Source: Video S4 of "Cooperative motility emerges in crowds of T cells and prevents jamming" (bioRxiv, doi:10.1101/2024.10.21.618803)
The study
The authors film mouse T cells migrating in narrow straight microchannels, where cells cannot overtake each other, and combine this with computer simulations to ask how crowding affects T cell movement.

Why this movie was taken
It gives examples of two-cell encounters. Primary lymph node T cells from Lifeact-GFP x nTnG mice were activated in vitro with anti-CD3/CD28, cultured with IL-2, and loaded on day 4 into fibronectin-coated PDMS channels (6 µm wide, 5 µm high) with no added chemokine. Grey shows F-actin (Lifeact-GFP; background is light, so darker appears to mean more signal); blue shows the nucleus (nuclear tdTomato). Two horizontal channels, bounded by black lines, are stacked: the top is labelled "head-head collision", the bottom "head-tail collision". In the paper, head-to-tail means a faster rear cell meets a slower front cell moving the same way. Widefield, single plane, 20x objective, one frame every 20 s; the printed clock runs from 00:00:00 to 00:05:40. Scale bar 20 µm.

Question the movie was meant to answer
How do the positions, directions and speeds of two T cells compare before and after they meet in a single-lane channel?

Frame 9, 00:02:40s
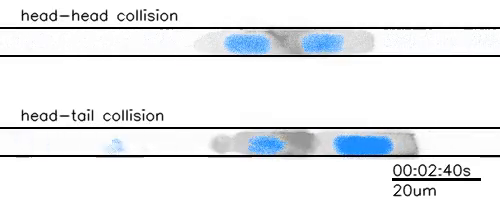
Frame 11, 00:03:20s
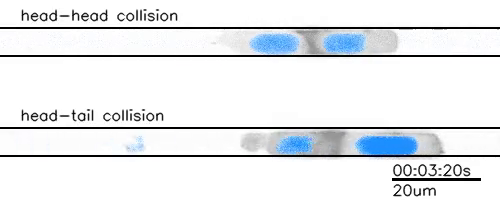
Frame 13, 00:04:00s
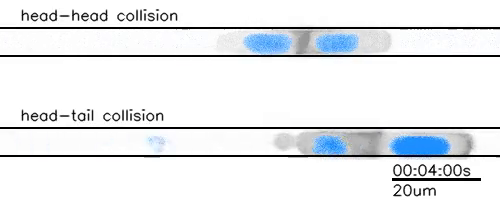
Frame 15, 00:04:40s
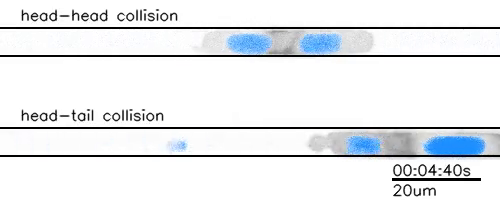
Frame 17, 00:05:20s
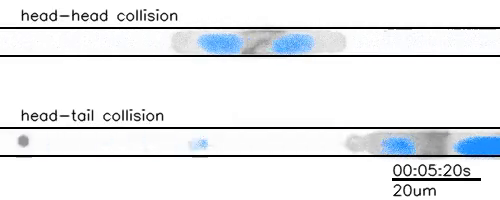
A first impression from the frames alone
The tilt of the contact F-actin reverses when the pair reverses direction. Frames: while the left cell gains ground (frames 9-10), the contact F-actin slants so that the left cell seems to reach further along the lower wall and the right cell along the upper wall. It is close to perpendicular and most compact around the stall (frames 11-13), loosens in frames 14-16, and reforms with the opposite slant in frames 17-18, when the right cell's direction prevails. Inference: the opposing fronts may wedge past each other along one wall, and the outcome may change when the wedge collapses and reforms on the other side. The slant could also be a by-product of ordinary wall-to-wall switching of protrusions. The notes mention an oblique band twice but not that its tilt flips around the reversal.

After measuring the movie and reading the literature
Actin slant between T cells flips without turning
In one pair of T cells that met head-on in a narrow channel, the actin band between them switched its slant as the pair turned back, but similar bands and free cell fronts also switch slant in cells that keep going, so the match may well be chance; only this one head-on pair that turns could be examined.

What could not be tested comes first. A link between contact slant and the outcome of head-on encounters needs many isolated pairs that turn. This movie has one; a search of Video S1 found one further isolated head-on pair, and it did not turn. The cells carry a single label, so whether one front wedges past the other is not visible, and at 20 s per frame the order of flip and stall is not resolved.

What is seen, in 1 of 1 pair: after contact at frame 7 the left cell pushes the pair right at up to 9 µm/min, the pair stalls between frames 11 and 12, then moves left at 5-10 µm/min. The F-actin band slants as "" in frames 9-11, is perpendicular at 12, is diffuse in 14-16, where the two estimators disagree, and is "/" in frames 17-18, firmest at 17. The flip is real.

Is it tied to turning? Flips also happen without it. In this movie 3 of 4 free fronts changed slant while their cells kept going, the left cell's from about +4 to -1.4 µm in 20 s. In the train of Video S2, always moving left, 2 of 4 readable contacts flip, although beside a dividing cell and shortly before the train slows. In Video S1 the slant changed sign in 7 of 26 windows around reversals and about 235 of 911 steady windows; under a strict filter, clean flips occurred in 15 of 40 steady pairs and in 0 of 2 reversal windows. Those contacts lie mostly inside trains. In isolated S1 pairs the figures lean the other way, 2 of 5 against 26 of 132, but with intervals too wide to judge, and the coarse images add noise.

Explanation (inferred): the band is mainly lamellipodial actin, perhaps mostly of the right cell, whose front was darker before contact, and fronts switch walls as they advance. This makes a chance match likely but does not exclude a by-product of the turn. The wedge mechanism is untested and has no support beyond coincidence in one pair.

Prior knowledge: all six figures were viewed and none plots slant; the passages read do not mention it. Fig. 1e shows slanted bands in the train without comment. PMC4262208 reports wall-to-wall alternation of the front in Dictyostelium. What is left as new is only that mouse T cell fronts and contacts show it. Interest is low.

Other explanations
(a) Opposing fronts wedge past each other and the collapse of the wedge decides the winner: about 0.08. For: zero tilt, a compact band and the stall coincide at frame 12. Against: one event; both cells carry one label, so no wedge is resolved; flips occur without turning. (b) The flip is a by-product of the turn, the losing front retracting and the winning front re-forming: about 0.15. For: the steep new slant follows the start of the turn (clear at frame 17), and isolated S1 pairs lean that way without significance. Against: flips also occur in steady motion. (c) Imaging or compression artefact: about 0.02; the band is many pixels wide and the two measures agree in frames 9-13 and 17, though not in 14-16.

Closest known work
PMC4262208 (opened, passages): Dictyostelium in 10 µm channels advance left and right front corners alternately along each wall while moving one way; after a collision a cell reverses and protrusion moves to its other end. Same: wall-to-wall switching of a confined amoeboid front. Differs: other organism, single cells, no band between two cells. Left as new: only that contact bands and fronts of mouse T cells do this, too. PMC6510777 (opened, passages): T cells packed in 15-80 µm channels; no contact tilt in the passages read. PMC4398973 and PMC5161303 (not opened, abstracts only): hemocyte collisions reorganise actin across the contact; modelled collision outcomes on lines. No tilt in either abstract.

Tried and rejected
Row-centroid slant disagreed with the shear estimator when the band was diffuse (frames 14-16). The S1 estimator recovers the S2 flip at contact 3-4 but other contacts there are noisy and often hit the limit, so limit and low-score values were dropped. The S1 setting with isolated pairs, 4-frame windows and 5 µm/min had no reversal events and stopped the script. The search for isolated head-head collisions in S1 found one, steady, with scattered tilt (+2 to -1). S2 contacts 1-2 (faint) and 4-5 (beside the dividing cell) were not read. The head-tail front cell's free edge changed only from about -0.5 to +1.3 µm and was not counted as a flip.

